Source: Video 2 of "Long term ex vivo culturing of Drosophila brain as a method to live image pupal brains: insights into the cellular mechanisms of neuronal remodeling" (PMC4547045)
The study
The authors dissect whole brains from Drosophila pupae, keep them in culture medium containing ecdysone, and test whether mushroom body γ neurons can be followed live during metamorphosis, when the brain cannot be imaged inside the animal.

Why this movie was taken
It tests time-lapse imaging of the cultured brain on an inverted confocal microscope (the text assigns Movie 2 to this; Movie 3 is the two-photon version, and no label in the frames confirms the microscope). The genotype is 201Y-Gal4, UAS-mCD8::GFP, without a further transgene: membrane-bound GFP, shown in grey, marks γ neurons. Brains were dissected at 6.5-7 h after puparium formation. There is one panel, a projection of a z-stack. The γ axons form a dorsal and a medial lobe, probably the upward and rightward arms here; the cell bodies are said to be out of frame. The printed clock gives time in culture, 00:00 to 11:40 (h:min). No scale bar is visible.

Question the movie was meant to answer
What happens to the labelled γ axons over about 12 h in culture, and how well can this setup record it?

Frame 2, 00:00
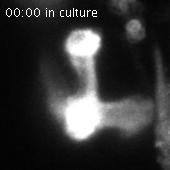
The mushroom body γ neurons still appear to have their larval wiring, with both axon lobes present and continuous. Each γ neuron normally sends one axon down the peduncle, where it splits into a dorsal and a medial branch; mCD8::GFP outlines the membranes of many such axons bundled together, so single axons cannot be resolved here. The dorsal lobe rises as a narrow stalk to a swollen tip, and the broader medial lobe extends toward what is probably the midline. The faint, broad tract climbing away from the lateral side of the junction is probably the peduncle itself, because sharper companion recordings show a labelled tract joining there. The junction is saturated, so modest loss of membrane there could go unseen. The small round body near the dorsal tip may be another labelled cell.

In intact pupae, ecdysone acting through its receptor EcR-B1 makes these neurons prune: axons bleb by about 6 h after puparium formation, the branches lose microtubules and fragment by about 8 h, and pieces are cleared from 12 h until few remain at 18 h, while the peduncle is spared (PMC9880076). Astrocytes already enter the lobes at 6 h, leaving round axon-free holes (PMC3897647); the dark patch in the lateral dorsal tip could be one, but glia are unlabelled. At about 7 h pruning may therefore have begun, although neither lobe shows clear gaps. The culture will span the pruning window, testing whether explanted neurons, supplied with ecdysone, carry out the programme.

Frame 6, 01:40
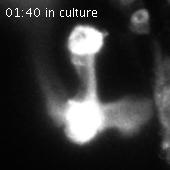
The γ neurons keep both larval axon lobes to a nominal pupal age of about 8.7 h, with no break in the dorsal stalk and little change in the brightness of the medial lobe near the junction. In intact pupae the branches have lost microtubules and fragmented by about 8 h, but the pieces are not cleared until after 12 h (PMC9880076). mCD8::GFP reports membrane only, so axon pieces still packed in place could pass for a continuous bundle here.

At the dorsal tip, a small spur appears on the medial side by 00:50 and lengthens by 01:40. It may be an axonal membrane protrusion or an early bleb, though tissue turning could also bring an existing process into view. The stalk loses nearly a fifth of its signal, mainly from the side away from the midline, which also looks patchier, with a brighter band beneath the tip; rearranged axon overlap could explain this as well as early pruning.

The round body now shows a clearer rim around a dark centre, supporting a membrane-labelled cell with an unlabelled nucleus. It shifts away from the dorsal tip, so the explant is deforming slightly.

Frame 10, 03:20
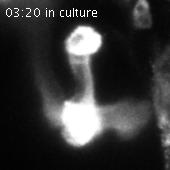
The γ neurons still hold both larval branches at a nominal pupal age of about 10 h: the dorsal stalk runs unbroken from junction to tip and hardly dims, and the medial lobe keeps most of its extent. The medial lobe does begin to fade, however, by roughly 15% since 01:40 and more toward its midline end; membrane loss or a slight change in tilt could do this. In intact pupae the branches have fragmented by this age but most debris is still in place (PMC9880076), so persisting membrane does not yet tell us whether the cultured neurons are pruning on time.

The spur on the dorsal tip did not keep growing. It has shortened to a nub by 02:05 and is gone by 02:55, so the earlier suggestion of progressive change there no longer holds. Retraction is possible, but the 02:30 image only repeats 02:05 and the whole explant jumps before 02:55, when the dark patch in the tip almost vanishes before returning at 03:20. A changed depth or angle therefore explains the loss equally well. The brighter band beneath the tip persists without becoming a gap, which favours overlapping axons over spreading breakage. The dark patch merely fluctuates, so it is not evidence of axon loss.

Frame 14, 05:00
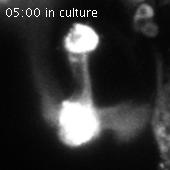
The γ neurons, now at a nominal pupal age of about 12 h, still keep both branches connected, but the dorsal stalk loses about a third of its signal after 03:20 and narrows. The medial lobe fades by roughly a fifth over the same time without gaps. In intact pupae, fragments begin to be cleared at about this age (PMC9880076), so removal of membrane from already broken axons could produce this; focus drift or bleaching may contribute.

The dorsal tip also shows uneven membrane. Its dark patch broadens until about 04:10, shrinks, and by 05:00 meets the lateral edge as a ragged notch, seen only once so far. In the stalk, the band beneath the tip gathers into a small bright spot from 04:35. Axons swelling or breaking locally could do both, but a turning lobe or shifting overlap could too. Faint specks lie just off the medial edge of the tip at 04:10 and 04:35, near where the spur had been; they may be shed membrane or a fine process seen in part.

Near the dorsal tip, the supposed single cell now resolves into a rimmed body and a rounder one sliding away beneath it, so it is probably two cells in moving tissue.

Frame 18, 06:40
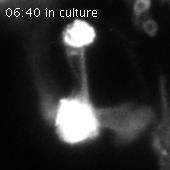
The γ neurons reach a nominal pupal age of about 13.7 h with both branches still joined to the junction, while the dorsal branch steadily loses membrane: its stalk now carries about 40% of the signal it had at 00:00. The medial strand of the stalk narrows and dims, the lateral strand becomes barely visible, and the tip shrinks slightly. The ragged lateral edge, seen only once before, now recurs from frame to frame, making a real surface irregularity more likely; the dark patch inside breaks into specks that keep changing. Blebbed or broken axons being removed piece by piece could do this, at an age when debris is being cleared in intact pupae (PMC9880076).

The medial lobe also fades, to about 60% of its starting signal near the junction, but keeps its extent; the gap at its end opens largely because midline tissue moves away. The probable peduncle, the faint tract lateral to the junction, stays nearly level and dips only in the last frame. That contrast argues against bleaching as the whole explanation, although tilt or focus drift may still contribute. The lower body near the dorsal tip now shows a rim around a dark centre, favouring a second cell over a detaching fragment.

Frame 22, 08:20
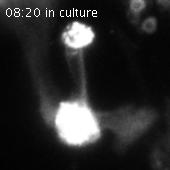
The γ neurons, at a nominal pupal age of about 15 h, look increasingly ragged in the dorsal lobe but have not separated from the junction. Dark specks spread through the lateral part of the dorsal tip, most clearly from 07:30, and break up its edge, while the stalk thins to under 30% of its starting signal but stays unbroken. This fits axons blebbing and fragmenting unevenly, with some surviving membrane keeping the bundle continuous; glial clearance cannot be judged because glia are unlabelled. In intact pupae, clearance of fragments is under way at this age (PMC9880076), so so large a loss is broadly on course, though a connected bundle shows it is not finished.

The medial lobe also loses signal, especially where it meets the junction, without fragmenting into visible pieces. The two cells near the dorsal tip stay about as bright, and the probable peduncle recovers from its dip at 06:40, which weakens uniform bleaching as the explanation. Tilt or focus drift remains possible, since midline tissue fades and slips away. The band beneath the tip blurs and returns, so it is not a progressive break.

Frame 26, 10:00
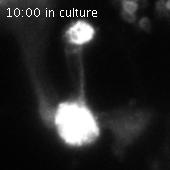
The γ neurons, at a nominal pupal age of about 17 h, continue to lose dorsal-branch membrane, yet the branch is still attached. The dorsal tip shrinks mainly from its ragged lateral side, which dims steadily from 09:10, and by 10:00 that margin is a dim fringe. The dark patch inside it persists, joined from 08:45 by a small dark spot that stays, so these now look more like lasting gaps between axon remnants than flicker. The stalk thins to a faint, slightly uneven thread without a clear break, at a little over a fifth of its starting signal. This would fit piecemeal removal of fragmented axons with some still intact or uncleared.

The medial lobe also fades, most at its neck beside the junction and at its midline end, which becomes indistinct; its middle lasts longer and no separate fragments are resolved. The two cells near the dorsal tip now lose their crisp rims and the lower one dims, so their steadiness no longer argues against focus drift or tilt on the medial side. The probable peduncle nearly holds its brightness, which still argues against uniform bleaching and matches its sparing in intact pupae.

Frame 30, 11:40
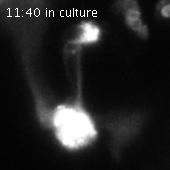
The γ neurons lose much of the lateral half of the dorsal lobe tip, the clearest regional loss in the movie. The lateral side drops sharply to grey and speckled by 10:25 and fades further until 11:15. By 11:40 it is nearly gone, leaving a thin strand along the base, while the medial half stays saturated. So sharp a boundary argues against bleaching and fits groups of axons being lost at different times, perhaps with glia clearing debris. However, the surviving part also shifts medially relative to the stalk in the last frame, so turning or focus drift may exaggerate that step.

The band beneath the tip condenses into a spot that recurs from 10:50, possibly an axon swelling or fragment. The stalk remains continuous at under a fifth of its starting signal, and the medial lobe fades to about a quarter without resolved pieces, while the probable peduncle persists. At a nominal 18.7 h, when very few fragments remain in intact pupae (PMC9880076), loss here is extensive but incomplete. The setup records regional loss, but saturation and movement hide single-axon breakage; no regrowth is visible.

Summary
Each larval γ neuron sends an axon down the peduncle that splits into dorsal and medial branches. In intact pupae, ecdysone signalling triggers local destruction: branches fragment by about 8 h after puparium formation, pieces are cleared from 12 h, few remain at 18 h, and the peduncle survives (PMC9880076). mCD8::GFP follows only the axon membranes here.

Through 03:20 both branches stayed connected, a spur on the dorsal tip came and went, and the medial lobe began to fade. By 05:00 (about 12 h) the dorsal stalk had lost nearly half its starting signal; under 30% was left at 08:20 and under a fifth at 11:40, without a visible break. The tip became ragged laterally from 05:00 and speckled by 08:20. Its lateral half dimmed from about 09:10, fell sharply by 10:25 and was nearly gone at 11:40, with the medial half still bright. The medial lobe fell to about a quarter. The faint tract lateral to the junction, probably the peduncle, largely persisted, and the junction stayed saturated, hiding moderate loss there. This resembles pruning of both branches with the peduncle spared, extensive but incomplete at a nominal 18.7 h. No regrowth was visible.

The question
The movie answers this partly. The γ axons lose membrane in both lobes over 11:40: compare 00:00 with 06:40 for the thinning stalk, 08:20 for the speckled tip, and 11:40 for the missing lateral half and dim medial lobe. Pruning is the likely cause, but apart from a few faint specks separate fragments are not resolved, so this records mainly loss of membrane rather than the moment axons break. Tilt or focus drift may contribute. The nearly steady peduncle argues against uniform bleaching.

The setup follows whole lobes for about 12 h and records regional loss. Saturation and tissue movement hide single-axon events, and one time point (02:30) repeats the image before it. A companion explant recorded every 10 min loses its stalk and lobes similarly, whereas another, whose condition its frames do not state, keeps both lobes to 11:45; culture alone therefore need not remove them. This movie by itself cannot show that the loss is ecdysone-driven.

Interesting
First, the dorsal tip loses its lateral half while its medial half persists (09:10 to 11:40). The tip of a companion explant also becomes dimmer laterally than medially, though less sharply. Neighbouring axon groups may be lost at different times, perhaps because glia infiltrate from one side; astrocytes enter the lobes from 6 h in intact pupae (PMC3897647). I am moderately sure the loss is regional, but unsure of its cause, since turning may contribute. Sparse γ-neuron labelling plus a glial marker would test this.

Second, the stalk shows two strands around a darker core (03:20 to 11:40), and the lateral strand fades more. The sharper companion recording resolves a few separate fibres lateral to the main bundle, so the strands may be distinct γ bundles, with or without an unlabelled core such as α′/β′ axons. Confidence is low to moderate; optical cross-sections with an α′/β′ marker would decide.

Third, the medial lobe thins first at its neck beside the junction (08:20), and by 11:40 its midline end has gone too, leaving a dim middle. Axons may break near the branch point before distal remnants are cleared. Confidence is low, because glare from the junction inflates the early signal at the neck and the lobe may slope out of focus. Deeper z-stacks with a second, stable membrane label, plus a pruning-blocked EcR dominant-negative control, would separate these.

